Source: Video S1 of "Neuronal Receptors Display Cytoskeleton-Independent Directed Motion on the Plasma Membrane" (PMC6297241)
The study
The authors label endogenous EphB2 receptors, a transmembrane tyrosine kinase receptor, on cultured rat hippocampal neurons with quantum dots and follow single receptors over time. The quantum dot (QD655) is quenched at acidic pH, so dots inside acidic vesicles should be invisible and visible dots are taken to be on the cell surface.

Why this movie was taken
It is an example of the raw single-particle tracking data, from which particle trajectories are extracted and analysed. Red dots are quantum-dot-labelled EphB2 receptors, superimposed on a bright-field image (blue-green) of dissociated neurons and their processes. A white arrow and a red arrow each point to one receptor the authors singled out for comparison. No drug or stimulation is mentioned for this movie. Single panel, 200 by 200 pixels; frame interval, duration and scale are not given in the available text. The first frame is almost plain green, probably a video decoding fault.

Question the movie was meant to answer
How do individual surface EphB2 receptors behave over time, and do different receptors behave alike?

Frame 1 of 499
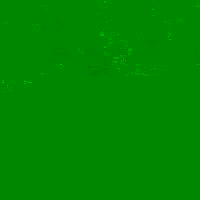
EphB2 is a receptor tyrosine kinase that spans the plasma membrane of these cultured rat hippocampal neurons. Outside the cell it binds ephrin-B ligands, usually carried on a neighbouring cell; inside, it has a kinase domain and a tail that binds PDZ scaffold proteins. From other work, ligand binding clusters EphB receptors and switches on signalling that shapes dendritic filopodia, spines and synapses, and EphB2 also associates with NMDA receptors through its extracellular domain.

A receptor free in the lipid bilayer should wander randomly. One bound to scaffolds, the cortical cytoskeleton, other receptors or ephrin-B across a contact should slow down or stay confined. Mobility therefore reports on a receptor's molecular partners, though it cannot by itself name them. The quantum dots let the authors follow endogenous receptors one at a time, revealing differences that a population average would hide. Because the dots are quenched in acidic vesicles, visible ones are taken to be at the surface; a dot that goes dark could have been internalised, but could also simply have blinked.

No stimulus is mentioned, so this should be basal behaviour. This frame is a decoding fault showing neither neurites nor identifiable receptors, so the starting positions and mobility cannot yet be read.

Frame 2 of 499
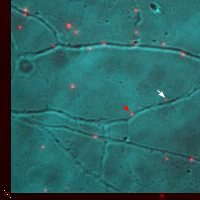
The neurons carry EphB2 at the surface along the shafts of several crossing, branched neurites, where single quantum dots sit well apart. That spacing reflects deliberately sparse labelling, so most EphB2 is probably unseen, and gaps between dots do not mean bare membrane.

The two singled-out receptors lie on the same neurite, a short stretch apart. They therefore probably share similar membrane and bathing medium, so if they move differently, local partners such as scaffolds, cytoskeleton or ephrin-B on a touching cell become a likely cause. The receptor at the white arrow is much fainter, which could mean blinking, defocus or smearing by rapid movement during the exposure.

Several dots lie away from any visible neurite. They may be stuck to the substrate or sit on processes too thin to resolve, so immobility alone cannot prove that a receptor is anchored. This is the first readable frame, so it gives positions but not yet mobility.

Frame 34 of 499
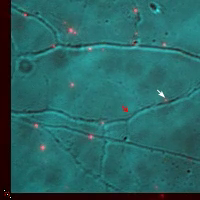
Surface EphB2 is already behaving in different ways on the same neurite. The white-arrow receptor stays at one spot, as expected if scaffold, cytoskeleton or a ligand-bearing contact holds it. The red-arrow receptor shows little net movement before it goes dark around frame 17 near its starting point and has not returned. Another dot farther along the shaft, by a side branch, lights up while the red-arrow receptor is still visible, so it is a separate receptor. The dark spell could be blinking, defocus or internalisation. The first frames are nearly identical, probably an encoding hold, so speed cannot be judged from them.

On the lower neurite, another receptor shifts modestly along the shaft. Dots on other shafts fade or appear, which fits blinking, defocus or rapid motion as well as internalisation.

The off-neurite group beside the upper branch changes position, roughly along a line, and a third dot separates from the brightest one. Those receptors are therefore not all stuck to the substrate; a thin, unresolved process probably carries them.

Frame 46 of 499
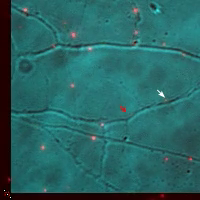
Surface EphB2 continues to show mixed mobility, with the white-arrow receptor held in place, though fading at the end, while others creep along the membrane. On the lower neurite one receptor makes a short move along the shaft, back toward the side-branch junction, and settles. Escape from a temporary trap could explain it, but so could diffusion alone. The receptor on the arrowed neurite shifts slightly toward a side branch and remains there, at the edge of the shaft.

Beside the upper branch, the brightest receptor moves gradually toward the main shaft, supporting an unresolved process beneath it. A companion passes close by and then disappears, so their identities could be swapped; a third dot, farther out, flickers near one site.

The red-arrow receptor itself stays dark apart from a trace at the bend late on. The arrow shifts back and forth meanwhile, so arrow movement alone is no evidence of receptor movement.

At the upper-left neurite, two dots coexist before one fades, ruling out a single jump there. Blinking, defocus or internalisation could explain the loss.

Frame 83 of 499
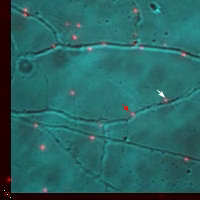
The red-arrow receptor now proves mobile but local: it becomes visible again at the neurite bend around frame 60, brightens, then drifts a short way along the shaft toward the white-arrow receptor, its arrow moving with it. Its return close to where it was lost favours blinking or defocus over internalisation. The white-arrow receptor, dark for part of this interval, recovers at its old place, so two EphB2 receptors on one neurite differ in mobility, probably through different local partners such as scaffold, cytoskeleton or ephrin-B.

Between the neurites, a solitary receptor moves back and forth along one line, with a net shift toward the arrowed neurite. This fits diffusion along an unresolved thin process, and argues against a dot stuck to the glass or free in the medium. Beside the upper branch, three receptors are visible together; one leaves the brightest and moves outward, so they are not a single cluster.

Other receptors return at or near old sites, as on the upper-left and lower neurites, which favours blinking there. One dot on the upper neurite appears without a visible approach, so recovery from blinking, arrival in focus and surface insertion remain possible.

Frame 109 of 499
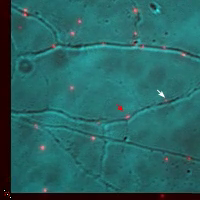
The red-arrow EphB2 receptor alternates between pausing and moving: it stays a little past the bend for most of this interval, then steps along the shaft, away from the white-arrow receptor. That reverses its earlier drift, which fits diffusion better than steady motor-driven transport; temporary trapping could add to the pauses, but a freely diffusing receptor also lingers by chance. The white-arrow receptor goes dark, then returns at the same site, so its fading is probably blinking or defocus while its local anchor persists.

The solitary receptor between the neurites now moves toward the upper neurite before partly turning back, so the earlier net shift toward the arrowed neurite was not a lasting direction. The brightest receptor beside the upper branch likewise retreats from the main shaft, then eases back, while the third dot there goes dark around frame 91. Such reversals along a line suggest random diffusion on narrow processes.

A receptor at the lower edge of the upper neurite holds still, then disappears abruptly. Blinking or internalisation could explain this; only reappearance at the same site would favour blinking.

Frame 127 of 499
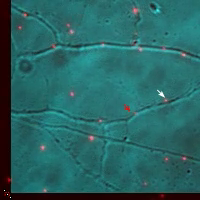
The red-arrow EphB2 receptor leaves another pause: it dwells at the bend, then moves along the shaft toward the white-arrow receptor, dimming as it goes. This is opposite to its last step, strengthening the case for diffusion over directed transport. Dimming could reflect smearing by faster motion, partial blinking or defocus. The white-arrow receptor stays put throughout, so its local restraint outlasts its neighbour's pause. On the lower neurite another receptor also holds still, then slips a short way along the shaft toward the junction.

The solitary receptor between neurites blinks out briefly, returns nearby, and later drifts back toward the arrowed neurite, another reversal.

Beside the upper branch, a dot reappears next to the brightest receptor after about 25 dark frames and moves away, while the outer companion fades. It is probably the third receptor seen there earlier, since three dots were visible together before, but the gap leaves its identity uncertain.

A stationary dot beside the lower neurite fades and returns at the same site, favouring blinking over internalisation.

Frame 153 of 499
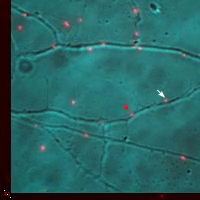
The red-arrow EphB2 receptor still explores only a short stretch of membrane: it shifts slightly either way along the shaft, then returns toward the bend, undoing its last step. This repeated return to the bend suggests loose corralling, perhaps by the submembrane actin cytoskeleton or weak scaffold binding. The white-arrow receptor fades and recovers in place, so its tighter restraint persists.

The solitary receptor between neurites holds still, moves quickly toward the arrowed neurite, then stops, while a receptor on the lower neurite pauses and then slides away from the side-branch junction. Pauses and moves thus recur at several sites without a shared direction, as unsynchronised diffusion would give; release from traps is possible but not shown.

Beside the upper branch, the brightest receptor retreats from the main shaft until it overlaps its neighbour, so their identities may be lost. On the upper neurite, two dots light up again at their old sites, favouring blinking.

Two neighbouring dots near the lower neurite fade together and both return, though one is lost again; such synchrony suggests local defocus or compression, weakening my blinking explanation.

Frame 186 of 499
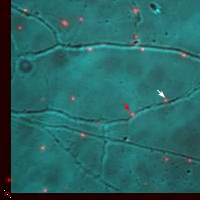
The two singled-out EphB2 receptors keep their contrast: the white-arrow receptor does not shift, while the red-arrow receptor dims almost out of sight, recovers beside the bend and then edges slightly toward its neighbour. Dimming without escape fits blinking or defocus within the same loose corral.

On the lower neurite, the far receptor leaves its site and slides away from the side-branch junction, with a gap when it goes dark. A dot just beside the shaft returns to the site it held before and stays put while the first is still visible, so it is a separate, more restrained receptor. The solitary receptor between neurites pauses, steps toward the upper neurite and stops, another reversal that favours diffusion.

Beside the upper branch, the overlapping pair separates and closes up again, so that overlap was no evidence of stable binding. On the upper neurite's lower edge, a receptor vanishes and soon returns to its exact site, favouring blinking over internalisation. On the upper-left neurite, a second dot joins the first, which later fades; their coexistence rules out a jump.

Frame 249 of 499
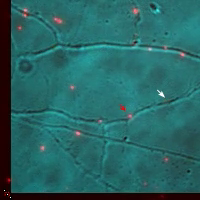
The neurons keep EphB2 in a mixture of held and roaming states. The red-arrow receptor steps to the bend, quickly returns toward its neighbour, pauses, then edges back again, so it stays within the same loose corral. The white-arrow receptor holds its place while visible; it goes dark for a few frames, returns to the same site and is faint again at the end, as blinking or defocus would give.

The solitary receptor between neurites first holds still, then runs steadily toward the upper neurite with a brief pause, undoing most of its earlier approach to the arrowed neurite. Diffusion can produce such runs by chance, although intermittent active transport is not excluded. The lower-neurite receptor slips away from the side-branch junction, then largely stays put.

On the upper neurite, one receptor creeps along the shaft, apart from one dark gap, while another lights up again farther along and remains fixed, repeating the arrowed receptors' contrast. Beside the upper branch, the pair repeatedly parts and overlaps as it shifts outward, which fits independent movement on a shared thin process.

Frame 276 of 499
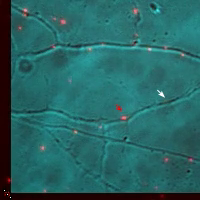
The red-arrow EphB2 receptor again alternates pausing and moving: it makes small excursions beside the bend, then steps past it toward the side-branch junction. Its elongated spot along the shaft probably reflects motion during the exposure. This move away from its neighbour takes it to the edge of the stretch it has explored so far, as diffusion in a loose corral allows. The white-arrow receptor briefly reappears at its old site before fading again, so its last disappearance is best explained by blinking or defocus, with its anchor intact.

The receptor near the side-branch junction leaves the arrowed shaft gradually, drifting across its edge toward the gap between neurites; it may be entering the side branch or a finer, unresolved process. The lower-neurite receptor creeps away from the junction, then partly returns.

The solitary receptor goes dark and a faint dot returns closer to the upper neurite, probably the same receptor continuing its run. Two dots on the upper neurite light up again at sites they held earlier, which favours blinking or refocusing over fresh insertion.

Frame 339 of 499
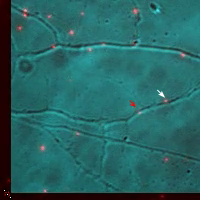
The red-arrow EphB2 receptor leaves the bend and travels along the shaft toward the white-arrow receptor, closing over a third of their separation. It dwells, almost goes dark, reappears just past the bend, pauses, then advances again. The dark spell hides the crossing itself, but the stretch around the bend evidently does not hold it for good, so a fixed corral now looks too simple. The white-arrow receptor goes nearly dark and returns at exactly its old site, so its anchor persists.

The receptor near the side-branch junction returns to the shaft, drifts out again and fades, weakening my suggestion that it was simply entering a branch. The solitary receptor's run stalls and partly reverses, which favours diffusion over active transport.

Beside the upper branch, the pair separates widely: one receptor settles near the branch while the other, after a reversal and a dark gap, heads toward the upper neurite. Two dots on that neurite disappear together; synchrony points to local defocus, though blinking or internalisation remain possible.

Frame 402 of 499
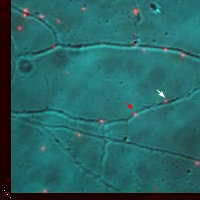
The red-arrow EphB2 receptor loses the ground it gained: it dwells, advancing slightly before easing back, goes almost dark, then reappears closer to the bend. The white-arrow receptor keeps its site. A return across the same membrane suits diffusion better than sustained transport.

The receptor near the side-branch junction reappears in the gap beside the shaft, then moves back onto the shaft and stays. This second return means its last fading was not a lasting loss, assuming it is the same dot.

Beside the upper branch, the receptor that had approached the upper neurite reverses and travels well back toward the branch, while its partner ends at the edge of the branch shaft, supporting an unresolved process joined to that shaft. The solitary receptor again advances, then retreats. On the upper neurite, one receptor also creeps back along the shaft, reversing its earlier drift.

On the lower neurite, one receptor moves steadily away from the junction, then slows, while a neighbour holds still before vanishing. Active transport of the moving receptor is possible, but a biased stretch of diffusion is enough.

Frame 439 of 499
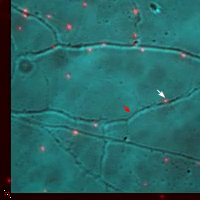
The white-arrow EphB2 receptor stays at its site while the red-arrow receptor dwells just past the bend, drops out of sight, returns almost where it was, then shifts slightly toward the bend while dimming and is lost again. The return after the first gap favours blinking or defocus over internalisation. The second loss is unresolved, and the arrow alone does not show where the receptor is.

The receptor near the side-branch junction slips off the shaft into the gap once more, with a brief dark spell and partial return. Repeated exits by much the same route suggest diffusion on a fine process joined to the shaft. On the lower neurite, a receptor beside the shaft holds still, then moves back along and onto it late on, away from the junction; release from a trap or diffusion alone could explain the step. The solitary receptor now only jitters, so its travel has paused.

Beside the upper branch, a bright dot appears nearer the upper neurite after a gap, then advances; its link to the earlier pair is uncertain. Several dots on the upper neurite appear or flicker at fixed sites.

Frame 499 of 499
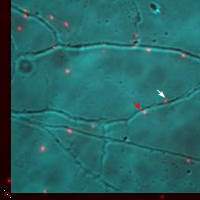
The red-arrow EphB2 receptor ends the movie on the move: it reappears just past the bend, blinks off and on, and steps farther toward the white-arrow receptor before its advance stops. Its latest dark spells therefore fit blinking or defocus better than internalisation. The white-arrow receptor dims repeatedly, with one long dark spell, but returns at its site, so their contrast lasts to the end.

Elsewhere, pauses keep giving way to movement. The receptor from the side-branch junction moves well clear of the arrowed shaft and stays in the gap between neurites, its farthest excursion. The solitary receptor resumes its approach to the upper neurite, then stops, while the bright lower-neurite receptor only jitters until it slips away from the junction. Another moves toward the junction along the same shaft, and the bright dot beside the upper branch retreats and re-advances. These opposing directions favour diffusion.

EphB2 receptors thus behave unlike one another, and one receptor's pace varies over time, as chance alone can produce. Local partners probably set this mobility, but the movie identifies none. Several dots are lost near the end; their fate is unresolved.

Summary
EphB2 is a receptor that spans the neuron's plasma membrane. Its mobility reflects both diffusion in the lipid and contacts with scaffolds, cytoskeleton, other receptors or ephrin-B on touching cells. Frame 1 is a decoding fault; with no frame interval given, times here are frame numbers.

The white-arrow receptor kept its site to frame 499, returning there after dark spells. The red-arrow receptor, on the same neurite, was dark for about 40 frames early on, then stayed near a bend with short reversing moves until about frame 276. It advanced past the bend by frame 339, lost ground by 402 and advanced again by 499. This fits diffusion, loosely confined near the bend at first.

Elsewhere, the solitary receptor between neurites moved toward the arrowed neurite by frame 153, then back across nearly half of the gap toward the upper neurite by 499, with pauses and reversals. A lower-neurite receptor slipped away from the side-branch junction in episodes. Many other dots held still or blinked, and some losses remained unexplained.

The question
Individual receptors do not behave alike, even on one neurite. Frames 83, 153, 339 and 499 show the white-arrow receptor at one site while the red-arrow receptor moves from beside the bend to well past it. Over 32 frames the red-arrow receptor's mean squared displacement is more than a hundred times the white-arrow receptor's, whose scatter is no larger than that of other fixed dots. The red-arrow receptor's pauses and reversals are no more uneven than free diffusion produces by chance, so switching between trapped and free states is possible but not shown.

The movie answers the question partly. It shows the heterogeneity clearly, but without a scale or frame interval it gives no diffusion coefficients in physical units, and a handful of tracks gives no proportions of mobile receptors. Dark gaps and crossings make some identities uncertain. The bright-field view behaves as a single still image, so movement of the neurites themselves would go unseen. Surface location rests on the dot's acid quenching, and the molecular cause of restraint is not shown.

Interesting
1. Several receptors away from visible neurites move back and forth along lines, notably the solitary one (frames 83–499). EphB2 may occupy processes too thin to resolve here. I am fairly confident they are not stuck to glass, less so about what carries them. A membrane dye with super-resolution or electron microscopy would test this.

2. The red-arrow receptor keeps to a short stretch around the neurite bend from about frame 60 to 276, somewhat less than free diffusion would usually cover, then leaves it. The bend could hold a contact or a cytoskeletal barrier. Confidence is low, because this is one receptor and its whole track is compatible with free diffusion. Mapping many trajectories against synaptic and actin markers, then disrupting actin or blocking ephrin-B binding, would separate these causes.

3. The lower-neurite receptor drifts mostly away from the junction (frames 83, 153, 339, 499), about twenty times farther than the slight common shift of the fixed dots, making stage drift an unlikely cause. Membrane flow or active transport could bias it, but free diffusion at its own pace reaches such distances often, and continuous identity is assumed. Directional analysis of many tracks, with and without microtubule or actin inhibitors, would test this.

